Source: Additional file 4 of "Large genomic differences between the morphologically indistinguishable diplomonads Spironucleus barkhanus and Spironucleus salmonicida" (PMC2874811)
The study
The authors compare two related diplomonads (flagellated protists with two nuclei, found in oxygen-poor environments): Spironucleus salmonicida, a parasite causing systemic infections in salmonid fish, and Spironucleus barkhanus, a commensal of wild freshwater grayling and Arctic char. Most of the work is on expressed sequences, sequence variation, codon usage and genome size; both species were also grown in culture and filmed.

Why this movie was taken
It is part of the basic description of the living cultured cells, one of four movies (one of morphology and one of swimming for each species). This one shows S. salmonicida, strain ATCC 50377, originally from a muscle abscess in an Atlantic salmon and grown without other organisms in culture medium. No treatment is described. Single greyscale panel, apparently transmitted light with no fluorescent marker, recorded with a 20× lens; 64 frames. Frame interval, temperature during filming and scale are not given, and no clock or scale bar is visible in the two frames seen.

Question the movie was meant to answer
What do living S. salmonicida cells look like in culture, and how do they move?

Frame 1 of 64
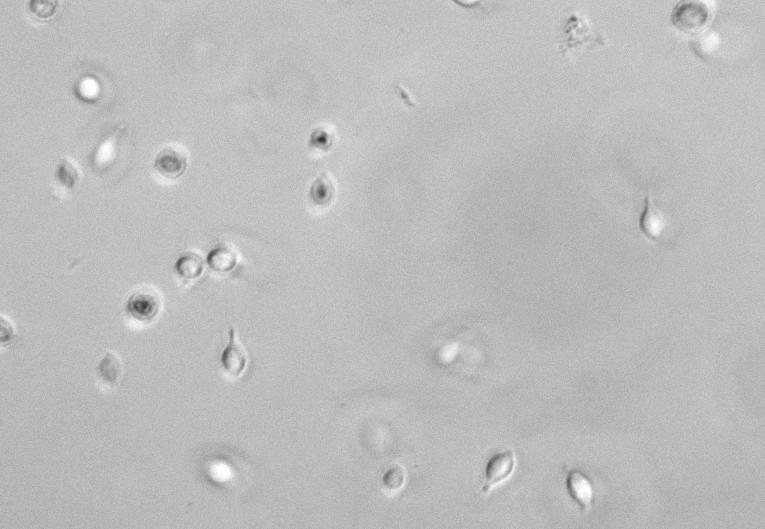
Spironucleus salmonicida grows here as single, free-swimming trophozoites. From other work, each has two nuclei near the front and eight flagella: six beat at the anterior end, while two recurrent ones run back through the body and emerge posteriorly. It lacks the signature proteins of Giardia's ventral disc, but a structure at its anterior end lies where the cell appears to attach to substrates (PMC4863580), so both swimming and attachment are open to it. It has no oxygen-respiring mitochondria; its hydrogenosomes probably make ATP from pyruvate (PMC3916229). The movie asks what shapes these cells take in culture and how the flagella move them, traits a parasite would need to travel through fish blood and tissue.

At the start the population is mixed in shape. Several cells are pear- or spindle-shaped, and some draw out into a thin stalk, probably the posterior end with its recurrent flagella, although single flagella are not resolved. Others look round; these may be pear-shaped cells seen end-on, perhaps attached front first, or cells that have rounded up through stress or before division. Two round cells touch, which could mean recent division or just chance contact. Cells lie at several depths, as their differing focus shows, so at least some are suspended in the medium rather than settled in one layer. One ragged granular clump may be a lysed cell. A single frame cannot show which cells are swimming.

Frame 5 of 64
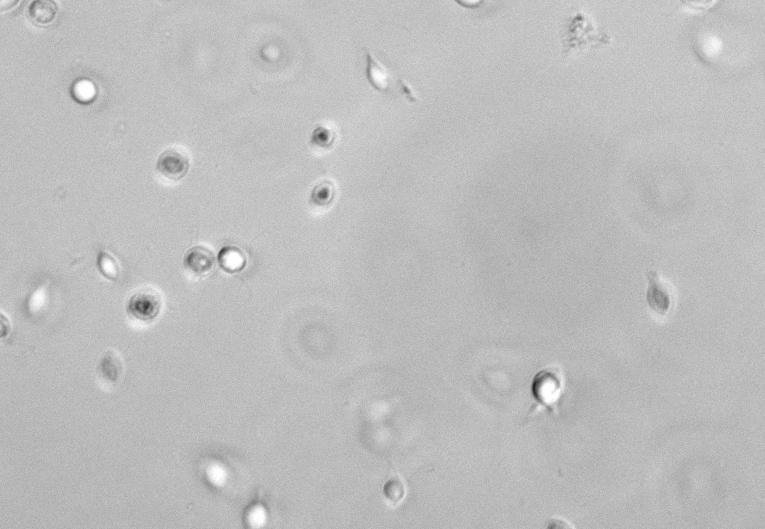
The pear- and spindle-shaped cells are swimming under their own power, blunt end first with the stalk trailing. This supports the earlier guess that the stalk is posterior, and in one swimmer a fine thread streams briefly behind it, probably a recurrent flagellum. Swimmers head in different directions past cells that barely move, which rules out a current as the main cause. Their paths are fairly straight and their speeds differ: one stalked cell covers several body lengths while another covers about two. Beating of the anterior flagella probably drives this, but the strokes are not resolved.

Two swimmers converge and now overlap as one rounded outline with two tails; they approached separately, so this is a crossing or contact, not division. Most round cells, and a few tapered ones, stay nearly in place, so those round cells are not simply swimmers seen end-on; they may be attached, stressed or inactive. The touching pair shifts slightly and opens a narrow gap, leaving its origin unclear.

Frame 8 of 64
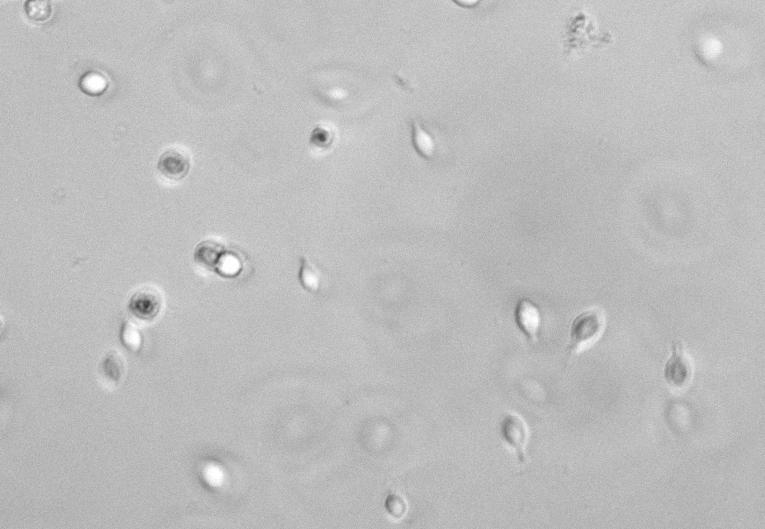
The swimmers are moving freely in three dimensions and steering past one another. The two overlapping cells draw apart, each still blunt end first with its own tail, so theirs was a brief crossing and neither adhesion nor division. Near them, a stalked cell swims the opposite way. Another swimmer comes into focus and blurs again as it travels, which shows it crossing depths.

One settled cell starts to swim. It had been small and dark-centred, holding its place since the start while swimmers passed, and its outline alternated between round and slightly tapered. It now leaves as a tapered, tailed cell and swings through a clear turn. A stationary round outline can therefore belong to a living, motile cell, probably held at one end and seen nearly end-on; attachment through the anterior end would fit, but no contact with a surface is visible. The turn also shows that paths are not always straight. Uneven beating among the anterior flagella could steer it, but the strokes remain unresolved.

A small spindle cell skirts a round neighbour that hardly shifts, without stopping or visibly binding to it. The touching pair now partly overlaps, so its members can move relative to each other, probably at slightly different depths. Several other round cells stay put.

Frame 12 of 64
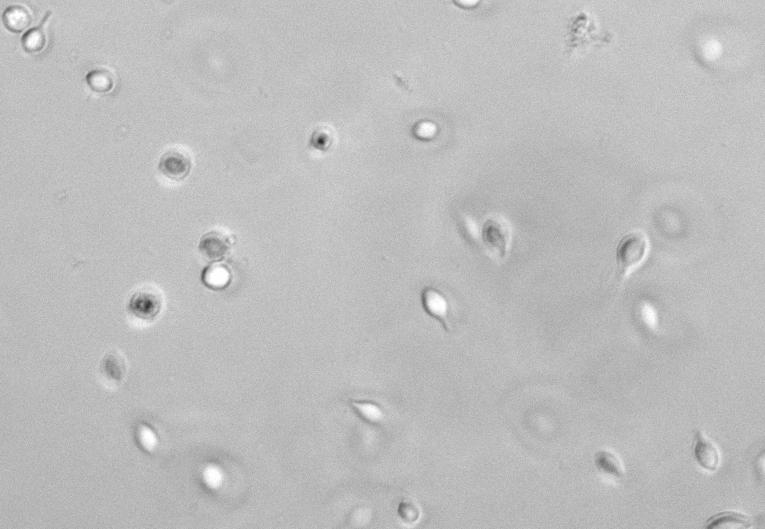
Swimming cells keep changing depth and heading while several round cells stay in place. One stalked cell holds an almost straight course, covering several body lengths; its stalk trails behind and bends slightly, probably with the recurrent flagella. Another tapered cell instead swerves sideways and back, so steering differs between neighbours. A blurred spindle swimmer comes into focus and turns into a compact, stalkless outline, further evidence that some round shapes are swimmers seen end-on. Another blurs as it passes close beside a second cell, most simply by slipping past at a different depth.

The touching pair nearly eclipse each other, then reappear in a new arrangement, so they lie at different depths and swing around one another. They stay close, so a tether or late division remains possible, but chance contact or tangled flagella would also fit.

A tailed cell arrives blunt end first against a granular round cell, which shifts by about its own width, probably nudged or carried by the swimmer's flow, though it may move itself.

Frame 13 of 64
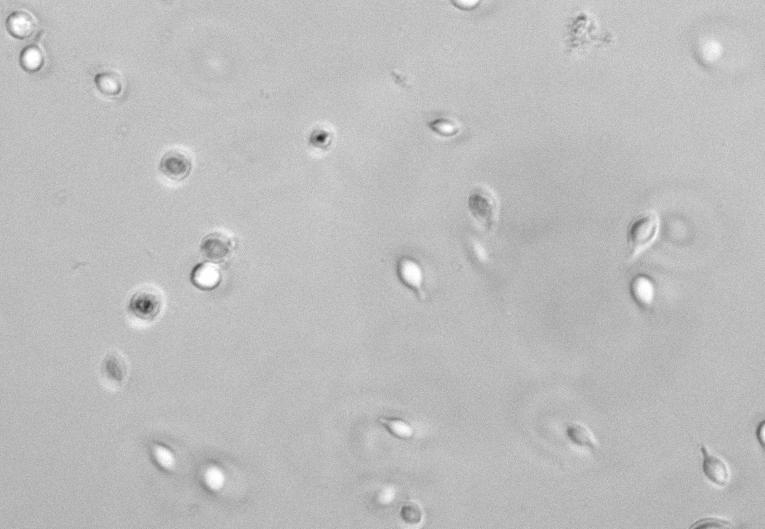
Swimmers keep travelling blunt end first in different directions, each covering roughly half to one body length in this single frame step. The trailing stalk keeps its line behind the body, which fits pulling by the anterior flagella, though their beat is still unresolved. A compact oval cell turns into a tapered swimmer with its tail behind it as it moves off, so it was probably tilted toward the viewer rather than rounded up.

The two cells that looked side by side pass in opposite directions and separate, confirming a crossing at different depths.

The tailed cell that reached the granular round cell now swims away with its tail end still close to it, so they had not bound firmly. The round cell shifts slightly the same way, probably drawn by the swimmer's flow or tail. In the long-standing pair, one member slides sideways around its nearly fixed partner while staying in apparent contact, which keeps a tether possible but does not show division. Other round cells remain in place.

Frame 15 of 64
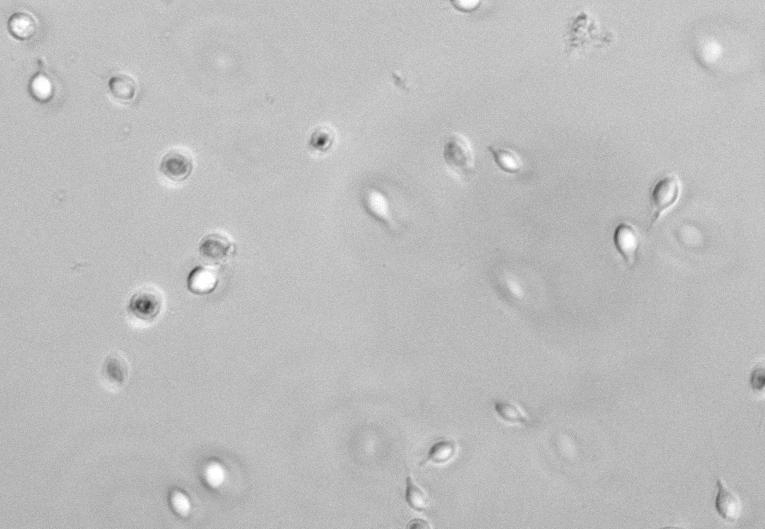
The swimmers keep dispersing, and close encounters again end without attachment. The tailed cell that had been beside the granular round cell swims more than a body length clear while the round cell hardly follows, so any tow was brief and no lasting tether held them.

Two other swimmers overlap and then separate. One turns from a sideways course onto a steeper one, while the other rises into focus and leaves obliquely in the opposite direction, its tail behind. Such turns probably come from uneven anterior flagellar beating, though contact or flow between the cells could contribute. A compact oval swimmer shows a trailing stalk as it advances, so its earlier outline mostly reflected tilt or focus.

Several round or oval cells keep their positions as swimmers pass, so there is still no sign of a shared current. The long-standing pair stays together with only a slight shift and no progress toward division.

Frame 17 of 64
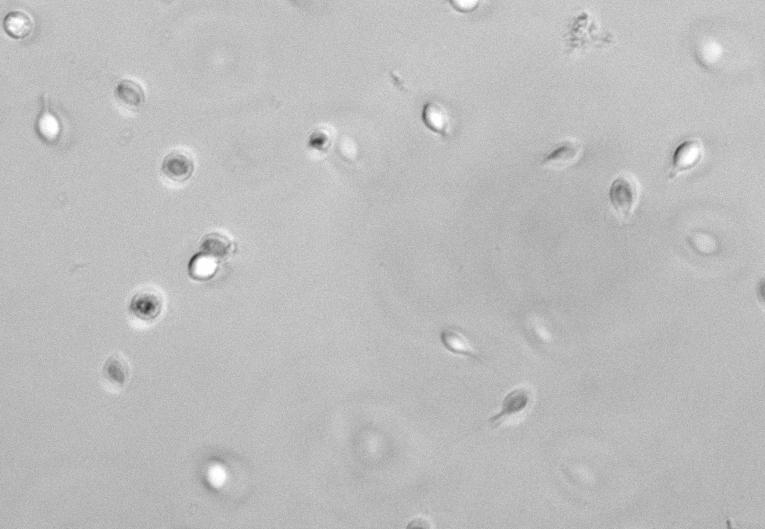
Swimmers steer individually and at different speeds, and one makes a clear turn in three dimensions. The cell that had just parted from its neighbour first continues forward. Its body then blurs while its tail stays sharp, and it comes out on a new heading with the tail swung round behind. This suggests the body tilted out of the focal plane during the turn, probably through unequal anterior flagellar beating.

Two other cells cross on diverging courses, each covering about two body lengths, while some neighbours cover only about one. One of them trails a faint thread well beyond its stalk, supporting the idea that the recurrent flagella extend from the posterior end. Cells leaving at the edge go blunt end first, tails last.

A blurred swimmer passes close to a small round cell that stays almost in place, so it is probably at another depth. In the long-standing pair, one member slides further over its partner. That fits a loose association, and there is still no sign of division.

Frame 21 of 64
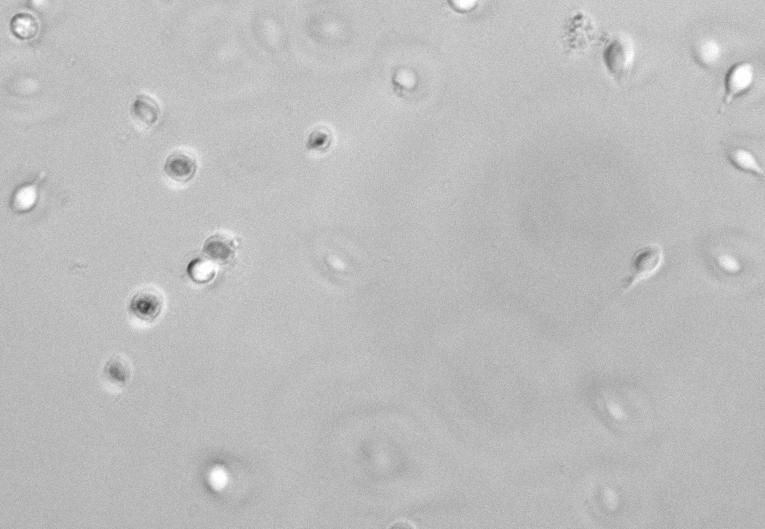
The swimmers keep their own pace and course, so each cell is probably setting its own flagellar output. One stalked cell holds an almost straight line for about four body lengths at near-constant speed, its tail trailing, and a blurred neighbour crossing it at another depth does not deflect it. A second cell covers only about a third of that distance while veering gently to one side, tail behind.

Two tapered cells converge near the ragged clump. The smaller turns compact and bright, probably tilting and changing depth, and is last distinct against its neighbour; it may now lie behind it or out of focus, so attachment is not shown. The larger continues without an obvious slowdown.

Another cell nears a tiny particle and blurs over it, probably at another depth. One oval cell creeps about half a body length, so not all slow cells are still: weak beating or drift would fit. The long-standing pair stays together, with no progress toward division.

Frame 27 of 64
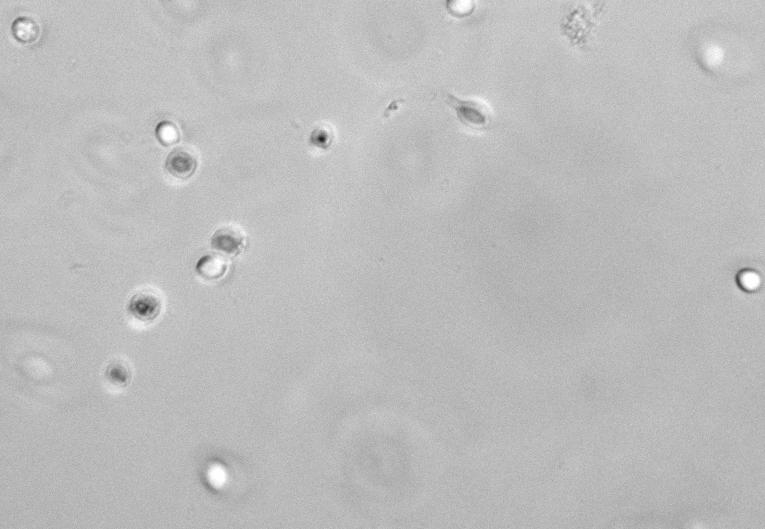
The swimmers turn sharply without stopping to attach. One tailed cell enters at the edge heading inward, becomes compact as it probably tilts toward or away from the viewer, then leaves on a sharply different heading with its tail behind it. Unequal beating of the anterior flagella probably swings the body round. Nearby, another cell holds a straight course out of view, its long thread trailing directly behind.

A newcomer swims in blunt end first and sharpens as it changes depth. As it passes a tiny particle, the particle shifts and reorients, probably moved by the swimmer's flow or touch. Near the ragged clump, the larger cell swims away and no cell remains there, so neither swimmer stayed attached to it.

One slow oval cell creeps about a body length toward a nearly still round neighbour, favouring weak beating over a shared current. The long-standing pair shifts slightly as a unit, which fits a loose link, but shows no division.

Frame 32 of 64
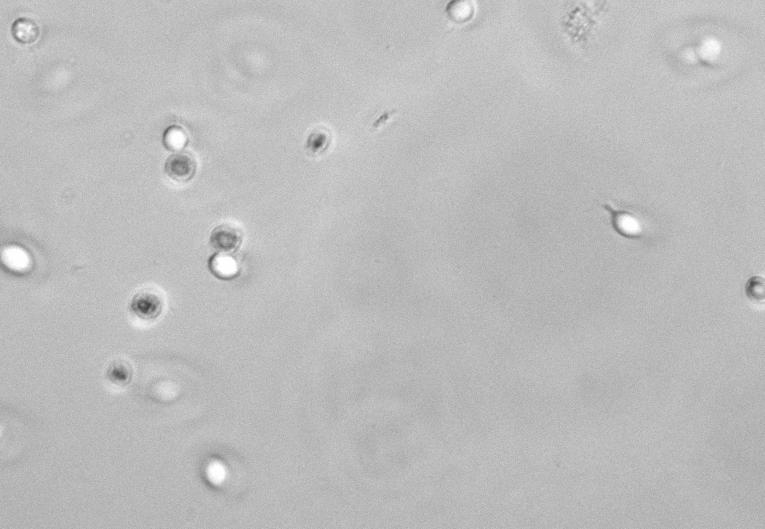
The swimmers keep travelling while some apparently settled cells prove to be active too. The tailed cell near the tiny particle covers about four body lengths blunt end first. Its body axis rocks from side to side along a gently curving path, then brightens as it probably changes depth. This would fit a body that rolls or wobbles as the flagella beat, although rotation is not resolved.

A small dark-centred cell hardly advances but changes from round to briefly tapered and back, so it is probably tilting in place with working flagella. The particle beside it keeps shifting and turning after the swimmer has gone, so that swimmer's wake alone no longer explains its motion; the neighbour's flow or Brownian motion could contribute.

A blurred swimmer passes a round cell without displacing it, probably at another depth. The slow oval cell now reaches its round neighbour, showing that a touching pair can form by approach rather than division. In the long-standing pair, one member again slides around its nearly fixed partner.

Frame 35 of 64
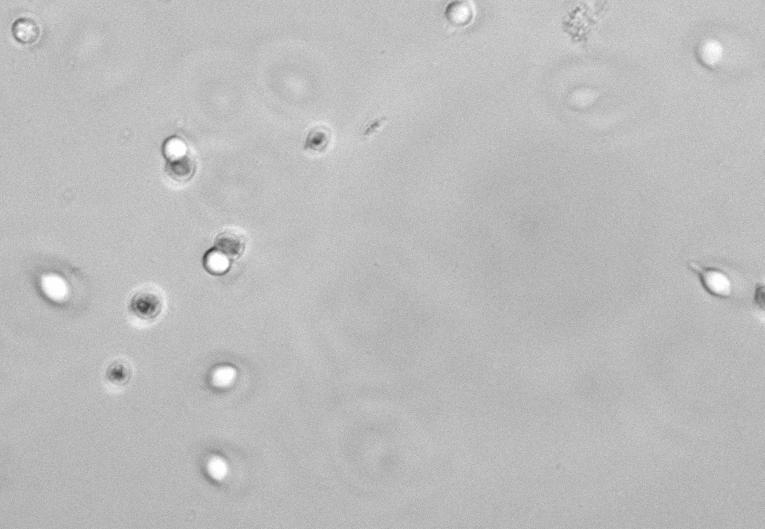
The swimmers carry on at a steady pace while both touching pairs rearrange without anything suggesting division. The stalked cell advances about two to three body lengths blunt end first toward a round cell at the edge. Its stalk briefly stretches into a long fine thread and then looks short and bent again, probably because the recurrent flagella flex or swing in and out of focus. The round cell shifts before the swimmer arrives, so contact cannot explain that movement.

Two blurred swimmers leave round or oval neighbours without displacing them; one sharpens as it changes depth along a gently curving path.

In both pairs the members slide until they overlap, so they lie at different depths. Such similar behaviour favours loose contact or tangled flagella, though a tether remains possible.

The small dark-centred cell tapers again in place, and the tiny particle drifts slowly toward it. That could be flow from its flagella, but passive drift fits too.

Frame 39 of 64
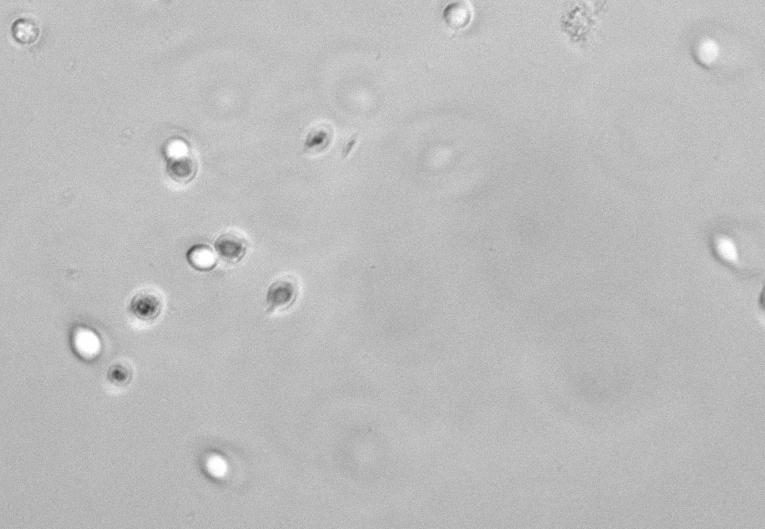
Swimmers still cross depths freely, and one makes this especially clear: it swims obliquely for about three body lengths while its bright body turns outlined, then dark, with the stalk trailing throughout. A dark or bright centre therefore mainly reports which side of focus a cell occupies, not its internal state. Both touching pairs have one bright and one dark member, which further supports different depths.

The stalked cell reaches the round cell at the edge, turns compact, then moves away on a nearly reversed heading with its thread swung round behind. This is most simply the same cell turning, probably through unequal flagellar beating or contact, although the edge hides part of the encounter. It did not stay attached.

One member of a pair slides from overlapping to just touching, favouring loose contact, while the other pair hardly changes. The particle drifts and turns closer to the small tapered cell. Flow from that cell's flagella is possible, but passive drift still fits.

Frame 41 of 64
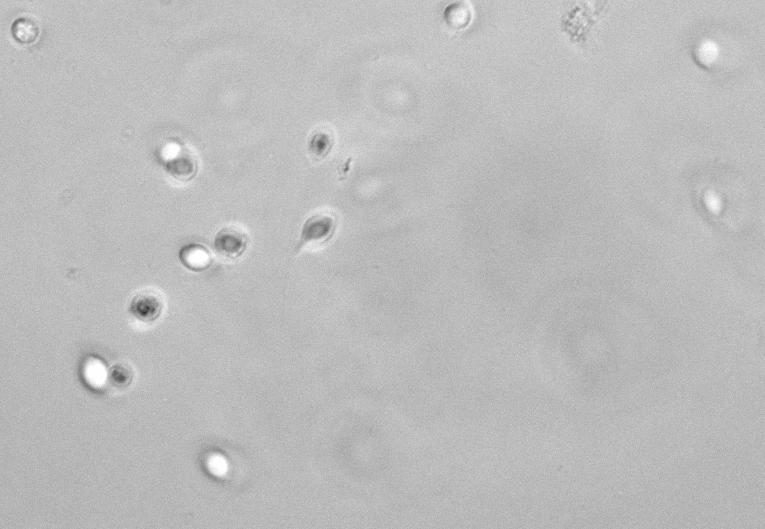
Another touching pair forms by approach: a slow oval cell creeps about a body length until its outline meets a small round cell that hardly moves. This supports the view that such pairs need not come from division. Their different focus suggests different depths, so membrane contact is not established. Of the two older pairs, one overlaps further as its out-of-focus member slides, while the other opens a very narrow gap, favouring loose association over a rigid link.

A tailed cell swims about two body lengths away blunt end first, and its tail lengthens and straightens behind it as its heading bends slightly. That fits forward pull from the anterior flagella, with tilt possibly exaggerating the tail's change. Near the edge a swimmer dims as it leaves focus, and two deeply blurred cells move in opposite directions, again arguing against a shared current.

The small tapered cell looks round again. The particle now slips past it rather than approaching, which weakens the idea that this cell's flagella draw it in.

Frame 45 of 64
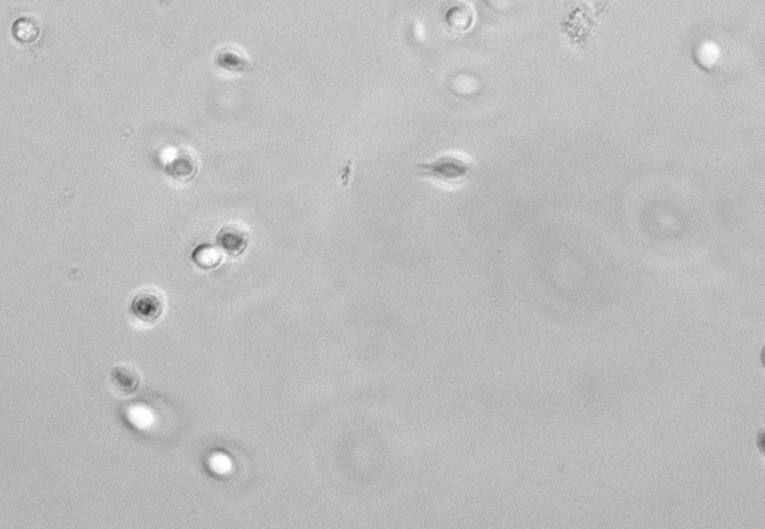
A second seemingly settled cell starts to swim. The small cell that had been rounding and tapering in place now leaves and covers about three to four body lengths on a curved path, tail behind, confirming that its flagella work. Its departure does not end the nearby particle's small shifts and turns, so its flow is not needed to explain them; Brownian motion or passing swimmers could do it.

The tailed swimmer covers nearly four body lengths past the particle, curving gently onto a new heading. Its trailing end now looks split into two fine threads, probably the paired recurrent flagella, though a 20× view leaves this tentative.

The touching pair that had just formed by approach comes apart: the out-of-focus oval cell keeps the pace it had before the encounter, about half a body length per frame, slides across the edge of its small partner and moves clear. Such undiminished speed points to a pass at another depth rather than binding. The partner is still disturbed a little: it shifts slightly and tilts from a round to an elongated outline, perhaps through flow or touching flagella. The two older pairs persist, one closing its narrow gap again, still without signs of division.

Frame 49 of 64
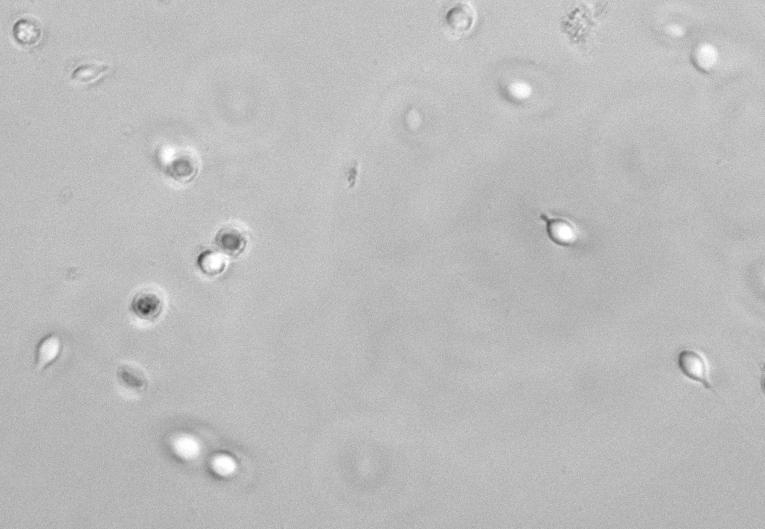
The swimmers keep curving through depth on separate courses. The tailed cell past the particle travels roughly three body lengths on a bending path while its body goes from dark to bright, crossing focus. Its trailing end stays split for a frame or two before reading as one short stalk, which favours two recurrent flagella that line up or tilt together as the cell turns, though they are still not resolved clearly.

Two newcomers swim in from opposite edges toward the interior, both blunt end first with tails behind, one swinging onto a steeper heading. Opposed entry again argues against a shared current.

The slow oval cell that left its small partner moves on by more than one and a half body lengths and nearly meets another oval cell. It looks larger and more blurred than that cell, so it is probably at another depth. Its steady progress, a third to a half of the pace of stalked swimmers, suggests slow swimming and chance encounters rather than lasting partnership. In one long-standing pair, a member pivots slightly around its partner, still touching; neither pair shows division.

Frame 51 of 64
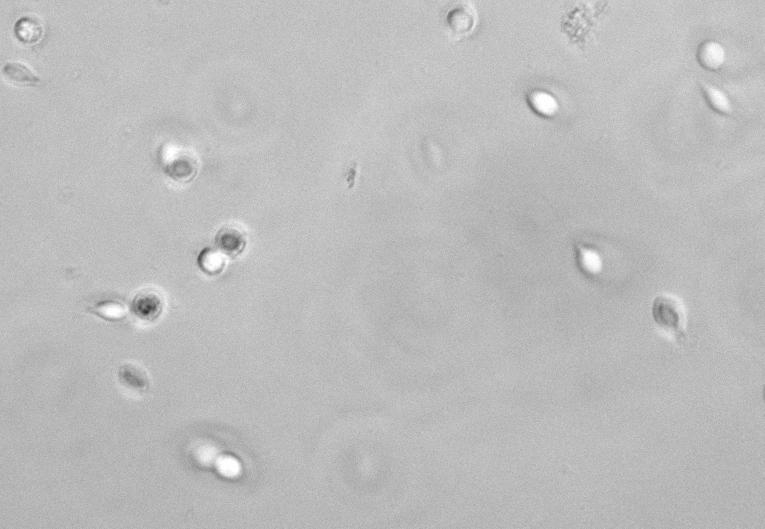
The swimmers keep steering individually, and depth separates most of their near-encounters. The newcomer that had taken the steeper heading swings toward a granular round cell and arrives blunt end first, tail behind. The round cell does not shift, so whether they touch is unclear. A blurred swimmer passes over or under another round cell and emerges sharper, more than a body length beyond it. That neighbour shifts only slightly, perhaps from the swimmer's flow.

The second newcomer and the tailed cell that had passed the particle converge but change focus in opposite senses: the tailed cell stays bright and blurs while the newcomer goes dark, so they are probably heading to different depths. The bright cell's stalk shortens as its apparent advance slows, which fits tilting out of the plane rather than weaker beating.

The slow oval cell now overlaps the other oval cell and is dimmer and more blurred than it, further support for different depths. The long-standing pairs scarcely change.

